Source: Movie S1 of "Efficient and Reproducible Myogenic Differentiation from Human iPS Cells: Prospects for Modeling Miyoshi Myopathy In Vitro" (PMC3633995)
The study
The authors put a doxycycline-inducible human MYOD1 gene (a master regulator of muscle fate) into human induced pluripotent stem cells (hiPSCs) with a piggyBac vector, and test how the cells respond when it is switched on, in healthy and muscle-disease lines.

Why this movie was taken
It follows MYOD1-inducible hiPSCs through the culture protocol from day 1 to day 7. Cells are plated as single cells without feeders on collagen I or Matrigel; doxycycline is added at day 1, and at day 2 the medium is changed to alpha-MEM with 5% knockout serum replacement. Single panel, greyscale transmitted light (looks like phase contrast), no fluorescent marker shown. The clone, whether it is a healthy line, and the frame interval are not stated for this movie. A yellow scale bar is at lower left, its value not readable. No running clock; a fixed text caption lies under the image.

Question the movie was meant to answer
What happens, if anything, to the shape and arrangement of the cells over these days, and how similar is it from cell to cell?

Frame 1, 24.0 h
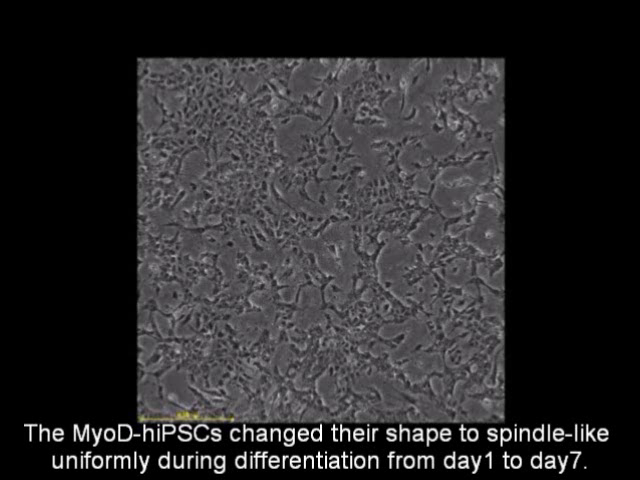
These are human pluripotent stem cells carrying a dormant muscle switch: a piggyBac-inserted MYOD1 gene that is transcribed only when doxycycline is present. hiPSCs normally grow as tight epithelial-like colonies held together by E-cadherin, and here they were plated as single cells on matrix, so each must attach, spread and find neighbours again. MYOD1 is a bHLH factor that, in other systems, pairs with E-proteins at E-boxes, opens muscle genes such as MYOG, drives cell-cycle exit and prepares cells to elongate and fuse. The experiment asks whether forcing it on can convert the whole population, and how evenly.

At day 1, around doxycycline addition, the cells have attached and partly regrouped. Small, compact cells crowd into patches, linked by thinner strands around cell-free matrix, so the layer is an open network with room to spread. Shape is already mixed: cells in the patches are short and polygonal, while some bordering the gaps are stretched or send out processes, and a few isolated cells are long and slender. MYOD1 has had little or no time to act, so this is probably an effect of plating: low density, perhaps with the ROCK inhibitor Y-27632, which a related protocol keeps on the cells for the 24 h before doxycycline [PMC5394914] and which lets cells extend long processes. The cells show no shared orientation across the field. Later spindle shapes must be judged against this mixed baseline, and shape alone cannot prove muscle identity.

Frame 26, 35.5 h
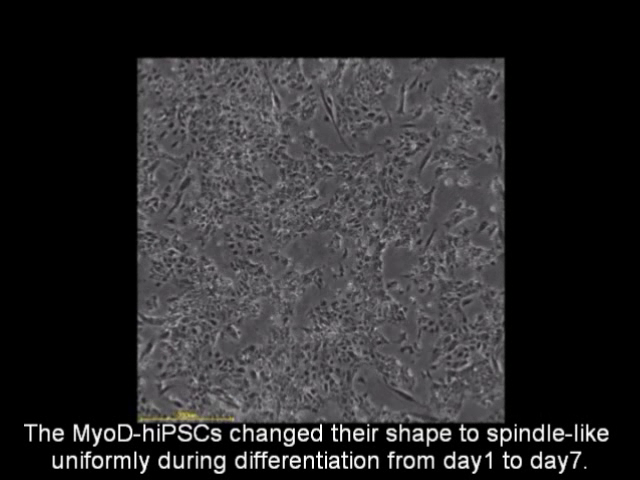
The cells are rebuilding an epithelial-like sheet; the population has not yet turned spindle-shaped. Over the first hours the thin strands and processes bridging the gaps shorten or disappear and their cells draw into compact islands, while cell-free matrix stays at roughly a third of the field. Only from about 33 h do these islands broaden and join, leaving about a quarter of the field open by 35.5 h. This is probably E-cadherin adhesion and actomyosin tension restoring pluripotent-type packing. Removal of a ROCK inhibitor would produce the same early retraction: a related protocol holds Y-27632 on the cells until doxycycline is added [PMC5394914], though this movie does not show whether it was used.

The loss of many stretched shapes supports reading them as a plating effect. A minority of long, slender cells stands out in and beside the gaps, without shared alignment. Several hold their place from the first hours, at the left edge and the lower right, with another near the top from about 27-30 h. Those are too early to be MYOD1 responders; they may be spontaneously differentiated or fibroblast-like cells carried over from culture. About half a day after doxycycline, MYOD1 protein may be accumulating, but most cells show no corresponding change in shape.

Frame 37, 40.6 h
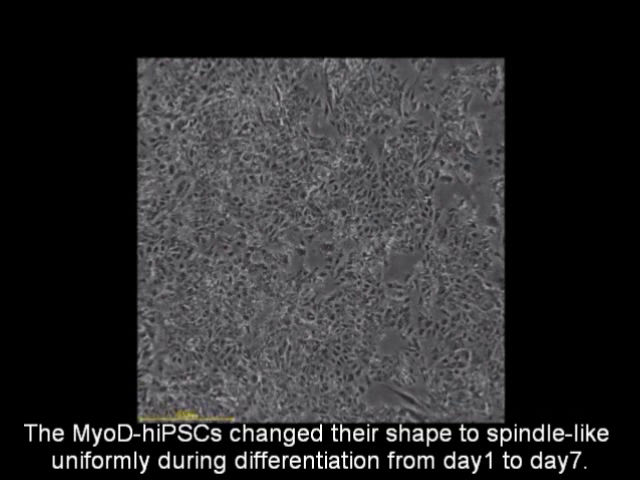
The cells are closing their sheet, and most of the population is now nearly confluent. Open matrix halves, from about a quarter to an eighth of the field. Cells bordering the gaps move inward: the central gap shrinks to a remnant and several smaller gaps disappear. One clear opening remains right of centre, others lie along the right side, and a few surround slender cells. The covered area grows by only about a sixth, and dark cell bodies rise in number by a similar amount while their spacing stays the same. That is close to what a population doubling in about a day would add, so division could supply most of the new coverage. Crawling edge cells, probably using Rac-driven lamellipodia gripping the matrix through integrins, would then carry the extra cells into the gaps. Thin spreading alone is less likely, since it should have lowered cell density.

Within the sheet, most cells remain short, though some look oval and lie roughly parallel to close neighbours. That could be crowding and migration or the first loosening of epithelial packing by MYOD1; shape cannot separate these. The slender cells at the left edge, the lower right and near the top stay in place as neighbours close around them. Their shape therefore does not depend on free space.

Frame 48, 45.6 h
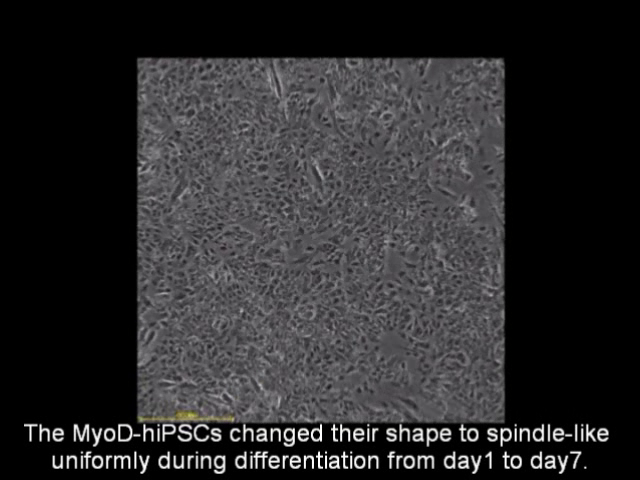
The cells keep most of their sheet closed, but the last gaps do not shut. Open matrix falls from about an eighth of the field to under a tenth by 44.2 h, then rises again by 45.6 h. The opening right of centre narrows strongly and then widens a little, while the central remnant is hard to distinguish. Smooth patches persist along the right side, and some contain dark, nucleus-like spots, so parts of what I called gaps may be covered by very flat cells.

Just above the centre, one cell or small group changes shape quickly: a compact, dark, bright-rimmed body at 42.4 h becomes a long, slender profile by 44.2 h and stays so through 45.6 h. It sits among packed neighbours, so free space alone does not explain it. About 20 h after doxycycline it could be an early MYOD1 responder remodelling its adhesion and cytoskeleton, or a loosely attached cell crawling over the sheet. The slender profiles near the upper edge and at the lower right are different: they were there before the sheet closed, so they say little about MYOD1.

Most neighbours remain short or oval, with no field-wide alignment. The visible shape response is therefore still confined to scattered cells.

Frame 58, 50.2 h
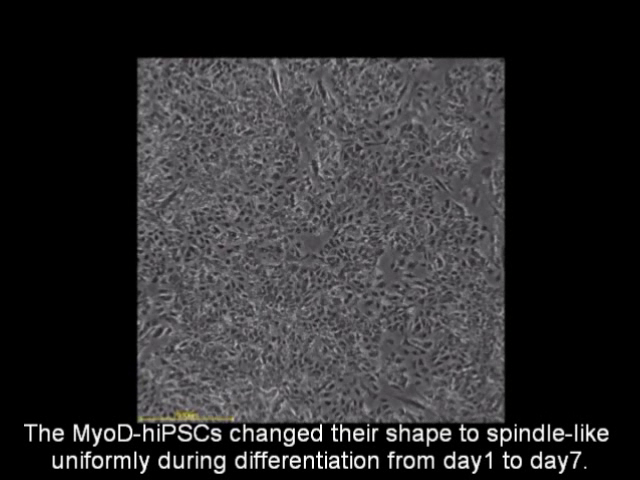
The cells keep closing their sheet overall while rearranging it locally, opening in some places and filling in others. Open matrix falls from about an eighth to a twelfth of the field. Yet a smooth patch returns at the centre from about 47.5 h and is distinct by 49.3 h, and another widens to its right. Meanwhile, cells crowd into the rounded patch lower down. Local opening suggests that contractile pull sometimes exceeds cell-cell or matrix adhesion. MYOD1-driven loosening of epithelial contacts could contribute, as could the scheduled switch to low-serum-replacement medium near 48 h, cell loss, or very flat cells occupying the patches.

The slender profile above centre lengthens through 49.3 h, then dims and shortens by 50.2 h as smooth space appears beside it. It has now kept its place for some eight hours, so it behaves like one persistent cell or bundle that moves and flattens. The slender profiles at the left edge and near the top also remain. Most cells stay short or oval without common alignment: the median dark cell body is about 1.8 times as long as wide, unchanged since 35.5 h. About a day after doxycycline, a uniform spindle response is therefore still not visible.

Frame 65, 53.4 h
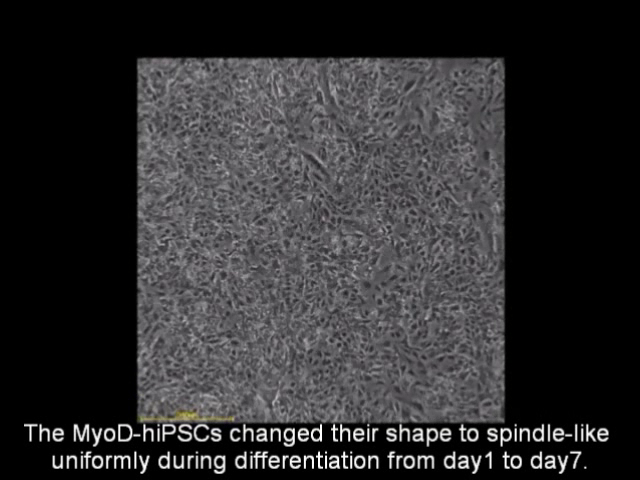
The cells refill the openings made over the previous hours, and open matrix drops to about a twentieth of the field. Neighbours reoccupy the central smooth patch between about 50.7 and 51.6 h, and the patch to its right shrinks to a remnant. This rapid closure favours migration and spreading over division, and makes lasting detachment after the medium change an unlikely cause of those gaps.

Above centre, the slender, bright-edged profile sharpens again by 51.1 h beside a smooth strip, lengthens and tilts through 52.5 h and persists, slightly softened, at 53.4 h. It has now lasted about ten hours at the same site, so it is probably a single elongated cell, or a few cells held together, that turns in place.

Most of the population has not changed shape. Some parts on the left look finer and streakier, but the median dark cell body is still about 1.8 times as long as wide and four in ten are nearly round. About 29 h after doxycycline, MYOD1 may already be acting inside the cells. In related MYOD1-inducible hiPSCs, MYOG protein appears a day after doxycycline [PMC10213064], so transcription can run ahead of shape. Polygonal cells remain common, and streaks share no field-wide direction.

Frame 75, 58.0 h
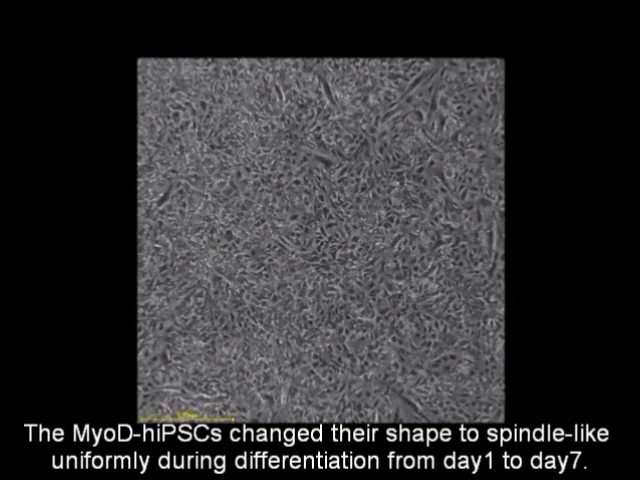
The cells now form an almost continuous layer, with only a few per cent of the field still open, and their shape shifts only slightly. Neighbours fill the smooth patch right of centre by about 57 h, and the open strip along the right side becomes narrower and more textured. In the upper right, cells that bordered open space now lie in long, roughly parallel streaks. Elsewhere the dark cell bodies lengthen marginally, to about 1.9 times their width. About 34 h after doxycycline, this may be the first sign of MYOD1 weakening epithelial adhesion and reorganising actin. Silencing E-cadherin alone makes human embryonic stem cells spindle-like over about four days [PMC7820496]. Crowding and the recent medium change remain alternatives.

The profile above centre shortens, turns and fades by 58.0 h. The one near the left edge, present since the first day, darkens and shortens from about 55 h, and another persists near the top. These long-lived slender cells stand apart from the population and probably should not be counted as its response. Short, dark-bodied cells remain in patches, especially near the centre, and streak directions differ between neighbourhoods.

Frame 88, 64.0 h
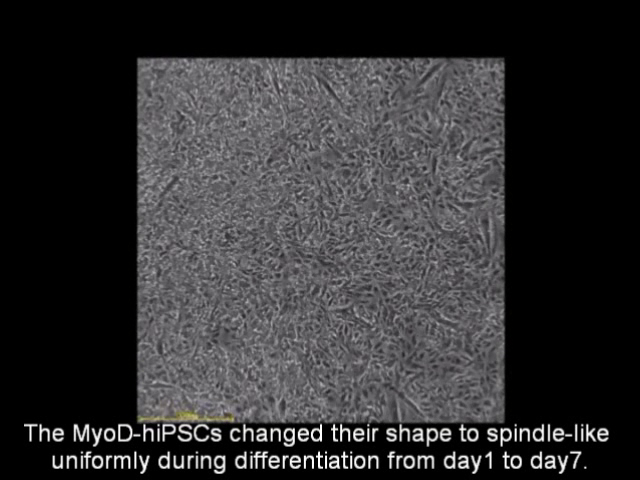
The cells elongate only slightly while the packed layer fills. Around the centre, some short, dark-bodied cells still present at 58.0 h give way to narrow, often curved profiles, and by 64.0 h small groups lie side by side just below and right of centre. With little open space left there, low density cannot readily explain this. Yet the typical dark cell body is still only about 1.9 times as long as wide, and more than a third remain nearly round. About 40 h after doxycycline, MYOD1-driven loosening of epithelial junctions and actin remodelling is plausible, though crowding can also narrow and align cells.

The left side becomes finer and more granular, so individual outlines are hard to trace. The texture turns steadily finer across the whole field, so a slow loss of focus or a thickening layer probably explains it better than a change in the cells.

The slender profile near the left edge stays in place throughout, becoming slimmer and fainter only at the end; another near the top and the upper-right streaks also persist. Such profiles are therefore not fleeting bundles. Orientation remains local, as weakly ordered as before, and no clear myotubes are visible.

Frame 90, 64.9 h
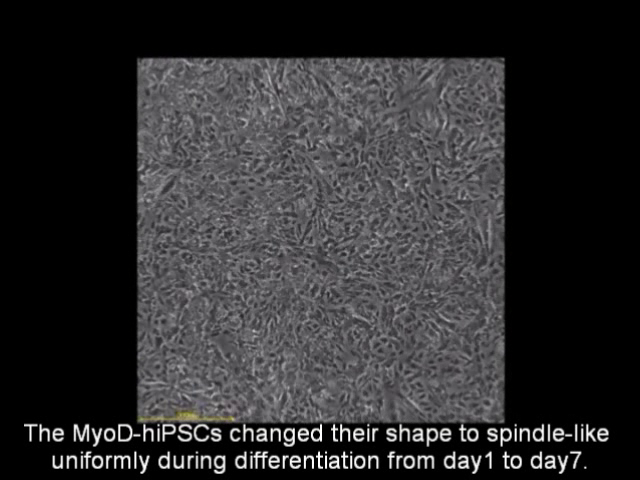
The cells did not remodel at this moment. Texture becomes coarser almost everywhere at once between two recorded images, which points to refocusing: cell positions match across the step about as well as across any other step, so a long unrecorded gap is not needed. The slender profile near the left edge and the streaks at the upper and far right remain, so this is the same population. The smooth patch above centre is less distinct, and a curved file of narrow cells now stands out near the centre, but both could be ordinary movement or sharper contrast.

The sharper view shows many short, oval, dark-bodied cells on the left and in the lower half, mixed with spindle-like groups; overall, the dark bodies are still only about 1.9 times as long as wide. About 41 h after doxycycline by the frame-based clock, elongation is therefore slight and uneven. MYOD1 may be acting at different rates from cell to cell, or local packing may limit shape.

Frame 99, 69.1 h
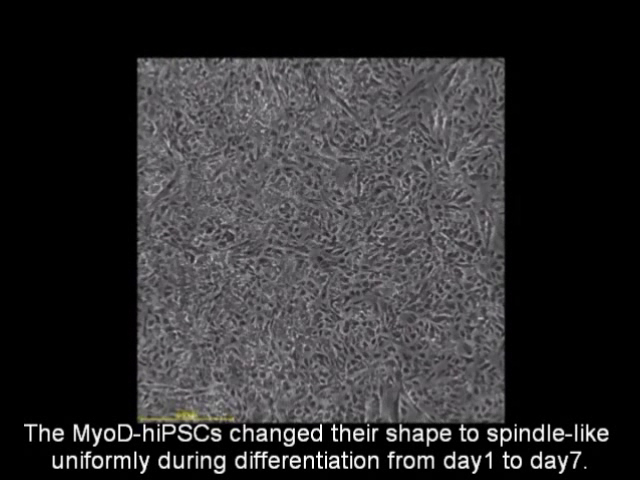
The cells keep shifting within a nearly full layer, but they do not elongate much further. The curved file of narrow cells near the centre disperses by about 66 h, and short, oval, dark-bodied cells now occupy much of that area. Elongation here is therefore probably still reversible, set partly by how neighbours pull and crowd, and not yet locked in by a stable muscle-type cytoskeleton. Cells turning or moving out of the file would look the same.

A smooth patch opens above and right of centre by about 67 h and becomes rounded and distinct by 69.1 h, while another widens near the right edge. Contractile neighbours may be pulling apart there, or a very flat cell may be spreading. In contrast, the upper-right group of long, parallel cells persists and stands out more brightly.

About 45 h after doxycycline, then, stable spindle groups coexist with many short cells. The uniform change claimed in the caption is not yet visible, and I see no clear myotubes.

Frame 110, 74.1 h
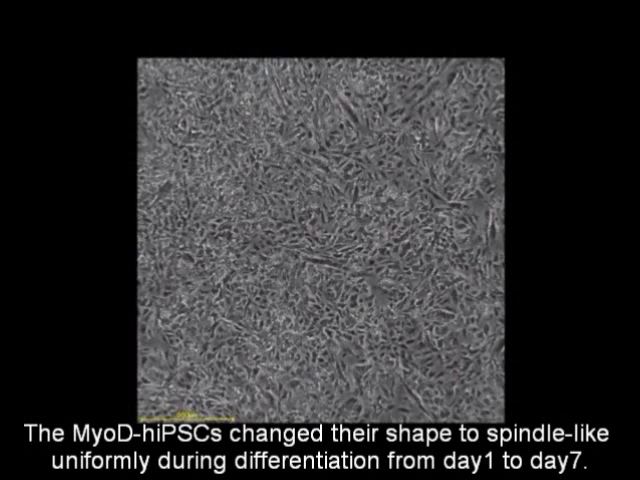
The cells lengthen a little more, but unevenly. Ring-like, oval outlines right of centre are partly replaced by narrower, rod-like profiles, mostly after about 71 h, although many short cells still lie among them; more than a third of dark bodies across the field remain nearly round. About 50 h after doxycycline, this fits MYOD1 slowly replacing epithelial junctions and cortical tension with a spindle-type cytoskeleton, though crowding or the slight focus drift that makes the whole texture finer could contribute.

Near the centre, a long, dark profile emerges by about 72 h and stays in place through 74.1 h, with slender neighbours alongside; another persists near the right edge, and one near the top has been there since before the layer closed. These could be single elongated cells or tight bundles, and fusion cannot be judged without seeing nuclei.

Neighbours refill the rounded patch above and right of centre by about 71 h, while a smaller one opens below centre, so local pulling and migration continue. The bright upper-right cells lose much of their prominence by 74.1 h, perhaps by flattening or moving. Streaks still follow local directions, and the response remains uneven.

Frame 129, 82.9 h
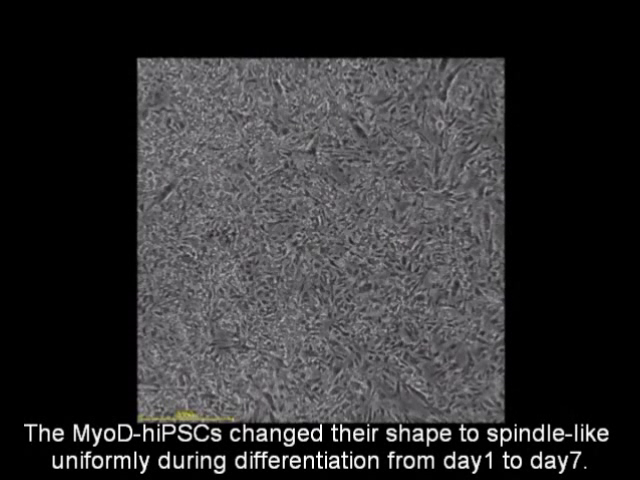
The cells change shape only slightly over these hours, and the layer stays mixed. The dark cell bodies remain about twice as long as wide, and roughly a third are still nearly round. Right of centre, oval, ring-like cells continue to give way to short, narrow profiles by about 80 h, while the left side grows finer and more granular and keeps somewhat more short cells. Because the texture becomes finer everywhere, slow defocus or a thickening layer probably accounts for much of the apparent slimming; continued division could also make cells smaller. About 59 h after doxycycline, MYOD1 is probably converting epithelial packing gradually, but this interval gives weak evidence for it.

The long, dark profile near the centre is still there at 75.5 h but is lost by about 78 h, so it was probably a transient bundle or a moving cell, not an early myotube. A smooth patch opens above and right of centre by 76.9 h and is largely refilled by 81.5 h, so the layer remains mobile. Toward the upper right, streaks gather into a fan-like array by 82.9 h, suggesting local alignment along tension. There is still no common direction across the field, and no clear myotubes are visible.

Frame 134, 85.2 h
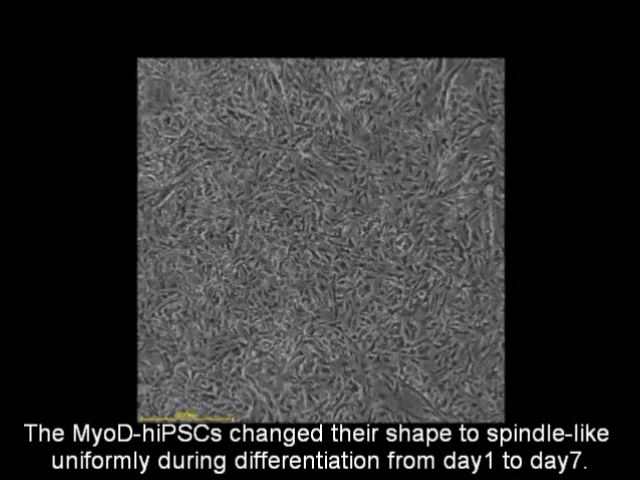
The cells come back into clearer view as a mixed layer, without having changed much within this interval. Through 84.7 h they shift only modestly, forming curved, side-by-side groups just above the centre. In the next recorded image the texture coarsens almost everywhere, as at 64.9 h, which points to refocusing; positions still match across the step as well as usual, so no long unrecorded gap is needed. Long streaks at the upper right and the smooth, elongated patch at the lower right persist, so this is the same population.

The refocused view is the fairest comparison with 64.9 h, about 20 h earlier. Dark cell bodies have lengthened from about 1.9 to 2.0 times their width, and slender cells now resolve in locally parallel groups, including on the left. Even so, about a third of the bodies remain nearly round. The long-lived dark profile near the left edge gives way to long, straight streaks, so some rearrangement accompanies the change of view. About 61 h after doxycycline, elongation has begun in all neighbourhoods, which favours a population-wide MYOD1 response, but it is still modest. I see no clear myotubes.

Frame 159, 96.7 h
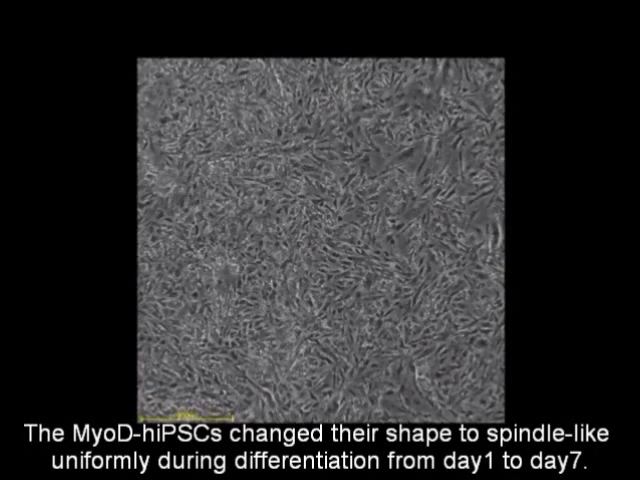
The cells elongate a little further and begin to line up with neighbours. Short, dark, oval cells are conspicuous left of centre at 87-90 h and become less prominent from about 91 h; across the field, nearly round bodies fall to just under a third. By 96.7 h slender cells lie in a broad diagonal stream right of centre, though order elsewhere has barely risen. In other spindle-shaped cultures, crowding and contact guidance produce such patches, so MYOD1 probably sets the shape while neighbours set the direction.

Above centre, a long, straight file emerges by about 90-91 h, sharpens through 93.9 h, then tilts and softens. Just to its right, a smooth patch opens from 88.9 h, is widest around 93-95 h and is partly recrossed by narrow cells by 96.7 h. Both could reflect actomyosin pull along a taut bundle, though a flat cell could occupy the patch.

About 73 h after doxycycline, slender cells are present in every part of the layer, mixed with shorter ones; fusion cannot be judged and no clear myotubes appear. In a related MYOD1-inducible line, myosin heavy chain is detectable about three days after doxycycline [PMC10213064], so muscle genes may already be on in cells this short.

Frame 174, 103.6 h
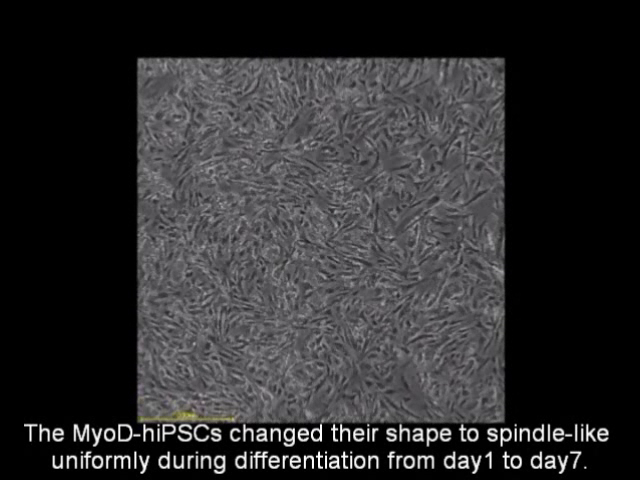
The cells are lengthening and aligning together, the clearest advance so far. Through about 102 h the change is small, with slender cells in gently curved, side-by-side groups beginning to appear above and left of centre. The sharper images from 102.7 h then show dark bodies a little over 2.2 times as long as wide, against 2.0 in the previous sharp view near 86 h, and only about a quarter nearly round. The diagonal stream right of centre persists, so some alignment is now durable. About 80 h after doxycycline, this fits MYOD1 having reshaped much of the population, while steric contact and traction spread direction between neighbours.

The straight file above centre fades by about 99 h, but an arched file stands out near the same place from 102.7 h, so softer focus may have hidden part of it. A smooth patch opens nearby by 100.4 h and remains, suggesting that contractile pull still rearranges the layer. The final images sharpen, the whole view shifts slightly, and a bright profile at the lower right vanishes. That fits handling of the culture, as at 64.9 and 85.2 h, so part of the apparent lengthening is refocusing. Short cells remain, especially left of centre, and fusion still cannot be judged.

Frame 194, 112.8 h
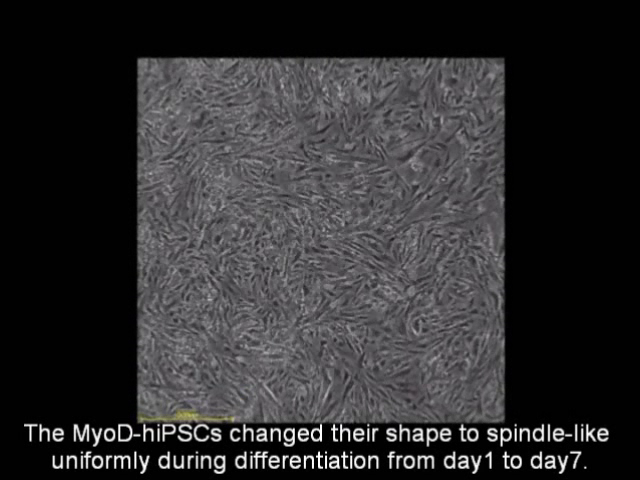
The cells keep lengthening and at the same time merge their local alignment into longer streams, so shape and order now advance together. By 112.8 h slender cells run in near-continuous, gently curved files from the upper left toward the right side, and the diagonal stream right of centre persists. In the lower part, right of centre, a fan of cells becomes distinct by about 107 h and remains, while a curved whorl appears farther right. In myoblast cultures, spindle cells form similar aligned domains after confluence, behaving as an active nematic with topological defects where directions conflict [PMC10019763]; contact guidance and actomyosin traction probably do the same here.

Neighbours fill the smooth lower-right patch by about 111 h and largely cover the one above centre by 112.8 h, so cells still move within the packed layer.

Short, dark profiles remain left of centre, clearly at 109.6 h, where order has hardly risen. About 89 h after doxycycline, spindle shape is widespread but length and order still vary. Side-by-side packing could favour later fusion, but none can be confirmed.

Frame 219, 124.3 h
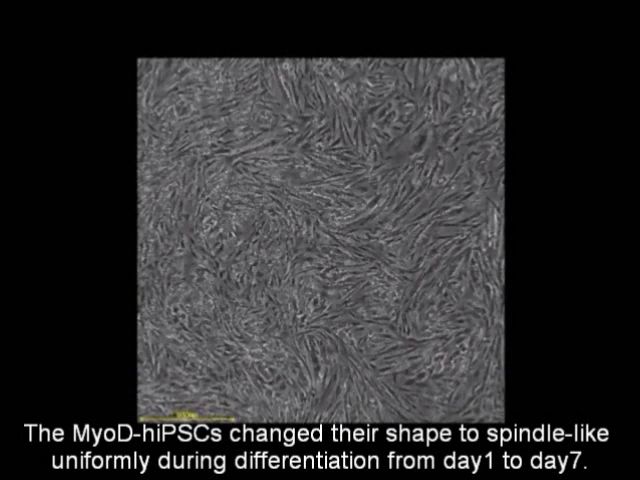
The cells are consolidating their spindle form into longer, more coherent streams, most clearly on the right side. Slender cells there become increasingly parallel from about 116 h, and by 124.3 h a broad diagonal band fills much of the area between the centre and the right edge. The whorl in the lower right loses its curved outline by about 118.8 h as neighbouring cells straighten. In other crowded spindle cultures, such defects resolve as cells steer along one another, so contact guidance and traction probably do this here too.

The lower fan persists but bends into a sweeping bundle. In the upper right, a smooth area with a dark oval body is distinct from about 118.8 to 122.5 h and then softens, perhaps a flat, spread cell that did not elongate like its neighbours.

Left of centre, profiles remain shorter and more tangled. About 100 h after doxycycline, spindle shape is therefore shared more evenly than alignment is. Parallel packing would suit later fusion, but I see no clear myotubes.

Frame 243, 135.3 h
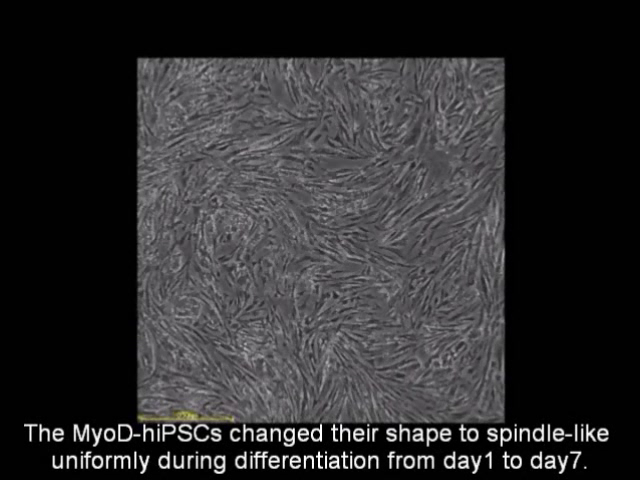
The cells extend their parallel order slowly toward the left half, which still lags behind the right. Above the centre, slender cells gather into long, nearly level files, already forming at 124-125 h and clearer from about 128 h. By 135.3 h these files arch over a tangled area left of centre, and another stream sweeps through the lower left toward the fan. Measured across the left half, however, alignment changes little until about 133 h and then jumps in the last recorded image over the whole field at once, as it does with refocusing; much of the apparent gain is therefore a sharper view. About 111 h after doxycycline, most cells are already spindle-shaped, and steric contact and traction among them probably set the direction.

Short, dark profiles remain left of centre, perhaps because streams meet there or because some cells respond less. A cluster of ring-like, poorly elongated cells also persists in the lower right, just below where the whorl resolved. In the upper right, a smooth patch is distinct by about 131-133 h and persists, either opened by pulling neighbours or occupied by a flat cell. Spindle form is widespread, but not strictly uniform; fusion remains unresolved.

